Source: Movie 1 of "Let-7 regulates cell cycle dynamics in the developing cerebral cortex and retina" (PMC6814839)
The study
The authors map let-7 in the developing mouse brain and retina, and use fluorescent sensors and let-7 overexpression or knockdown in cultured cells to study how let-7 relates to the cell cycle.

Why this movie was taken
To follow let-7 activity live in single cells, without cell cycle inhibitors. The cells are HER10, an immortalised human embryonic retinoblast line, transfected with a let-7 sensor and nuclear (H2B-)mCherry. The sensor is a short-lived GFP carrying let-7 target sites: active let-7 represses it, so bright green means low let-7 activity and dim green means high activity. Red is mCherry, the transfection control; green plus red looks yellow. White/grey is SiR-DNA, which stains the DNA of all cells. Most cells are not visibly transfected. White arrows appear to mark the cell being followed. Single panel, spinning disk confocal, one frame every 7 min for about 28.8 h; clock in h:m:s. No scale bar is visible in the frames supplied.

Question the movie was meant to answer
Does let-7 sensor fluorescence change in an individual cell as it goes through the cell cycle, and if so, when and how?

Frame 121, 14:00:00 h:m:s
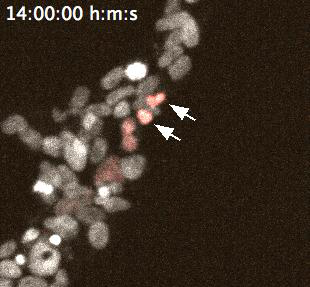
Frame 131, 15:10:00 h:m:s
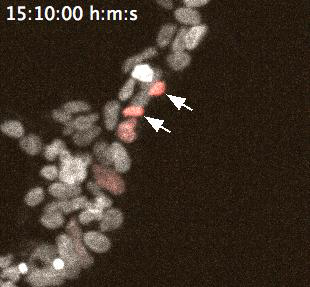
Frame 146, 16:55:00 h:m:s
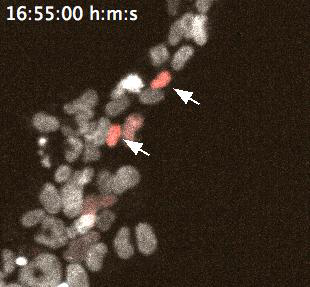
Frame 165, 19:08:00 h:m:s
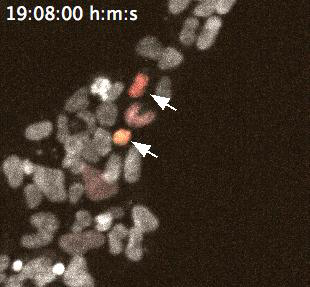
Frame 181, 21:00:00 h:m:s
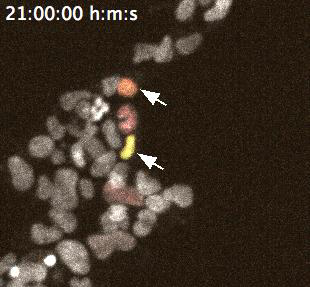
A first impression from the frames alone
GFP recovery has a dead time and then a rise, unlike simple re-accumulation at a constant rate. After chromatids separate (frame 117), neither daughter shows clear GFP for about 4 h (lower, to about frame 152) or 6 h (upper, to about frame 170). GFP then climbs over several hours. If production were constant and the protein short-lived, accumulation should start within the maturation time and slow as it nears its plateau, not wait for hours. A delayed onset therefore favours a change in production or repression during G1, which bears on the alternative the notes left open. Relief of let-7 repression fits. Late return of transcription, or of plasmid to a re-formed nucleus, would also fit. A detection threshold under SiR-DNA signal could create part of the lag.

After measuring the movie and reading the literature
Delayed reporter return after division also in control
In both daughters of one filmed cell, a green let-7 reporter stayed dark for about four hours after division and then rose with a speeding-up curve. A control reporter without let-7 sites also stayed low for hours in both daughters of its filmed cell, so the pause alone is not evidence of let-7 activity, although its cause was not tested.

What could not be tested comes first. There is no let-7 sensor with mutated sites, no second let-7-sensor movie and no measure of transcription, so the cause of the delay is untested. The best available stand-in is the authors' miR-1 sensor.

The observation holds in 2 of 2 daughters of one division. Blue in the composite carries only SiR-DNA, so GFP is green minus blue, and untransfected nuclei then read about zero. After anaphase at frame 117, both daughters rest on a floor of about 2 grey levels. Integrated GFP rises for good at frame 149 in the lower (3.7 h) and 155 in the upper (4.4 h). The rise is convex. Constant production fits worst at every half-life tried; delayed, growing production fits best. A gradual start-up without a strict pause is intermediate, so the length of the pause depends on the model. The first 1.5 h after anaphase is poorly measured and the late plateau is display clipping.

Does this speak for let-7? The control says not by itself. In Movie 2, 2 of 2 miR-1 daughters stay low for hours, but only 1 of 2 clearly recovers, after about 8 h. In Figure 6B both miR-1 daughters sit near a floor and then rise slowly; this may be the same cell. mCherry, not a let-7 target, also stays low and then rises in Movie 2 and in the paper's red traces. Independent work sees plasmid-borne RFP appear 2-5 h after chromosome segregation (PMC8776997). I infer a general slow restart of plasmid expression, at about 0.6.

Several measurements pull the other way. The control's recovery is later and weaker. In the main movie GFP rises before mCherry clearly does, while in Movie 2 mCherry leads; a single shared restart predicts neither difference. The upper daughter's mCherry also drifts up about 20% during the pause, so production had not clearly stopped. And let-7s daughters pass their mother's starting level. Relief of let-7 repression may therefore add to the later rise.

The paper plots this exact cell and says only that GFP 'later returned'; the passages read do not discuss the lag. Its statistical test concerns the decline before division, which this finding leaves untouched. What is left is a caution for this experiment: low sensor signal in the first hours after division should not, alone, be read as high let-7 activity.

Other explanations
1. let-7 repression persists into early G1 and is then relieved. For: let-7s rebounds earlier and more steeply than the control and passes its mother's starting level (Fig. 6B). Against: 2 of 2 control daughters are low for hours too. Probability about 0.2 as main cause of the pause; about 0.4 that it adds to the later rise. Not excluded: n = 1 let-7s division.
2. Multi-step start-up from division (mRNA build-up, maturation) with no discrete delay. Quadratic production misfit 3.6/5.4, much better than constant but 5-8 times worse than delayed growth at a 4 h half-life. About 0.12; it shades into the best reading.
3. Detection threshold, SiR-DNA masking or black level. For: no independent green background noise. Against: unmixed untransfected nuclei read about zero and the daughters' floor is 2 levels above them; the paper's fluorescence plot has the same floor. About 0.06.
4. Constant production of a short-lived protein. Worst fit at every half-life. About 0.02.

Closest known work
PMC6814839 (source, opened): nearest. Plots the same traces and control; the passages read do not discuss the delay. Left as new: only the measured onset times and model comparison for 1 division, and the caution that the control shares the low period.
PMC8776997 (opened): plasmid RFP appears 2-5 h after chromosome segregation, median 150 min, a small fraction after 500 min. Same: plasmid expression begins hours into G1. Differs: first expression of new plasmid in HeLa/U2OS, with daughters usually comparable, not recovery in an already expressing lineage.
PMC5626736 (opened): time-lapse destabilised-GFP miRNA sensors; ~4 h delayed response to induced miRNA, modelled through mRNA. Differs: stable lines, daughters averaged; no post-mitotic lag in the passages read.
PMC10559310 (opened): plasmid gathered into cytoplasmic containers, in some cases after leaving the nucleus. A possible mechanism, not sensor recovery.
PMC7328517, PMC9157305, PMC8516288 (abstracts only): transcription loss at mitosis and reactivation.

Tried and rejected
SiR-DNA masking: unmixing leaves untransfected nuclei near zero. Repeated frames: none. Constant production from anaphase: worst fit. Late plateau: display-clipped, not used. Masks before about frame 130: not relied on. Automatic arrow finding in Movie 2 was patchy, so its daughters were placed by hand on about every sixth frame; onset there is approximate. Red bleed-through as the source of the recovering Movie 2 daughter's GFP: rejected, its sister has similar red (up to 141) with GFP of only 7-17. mCherry as a precise production clock: rejected, red is partly clipped and H2B-mCherry is probably stable.

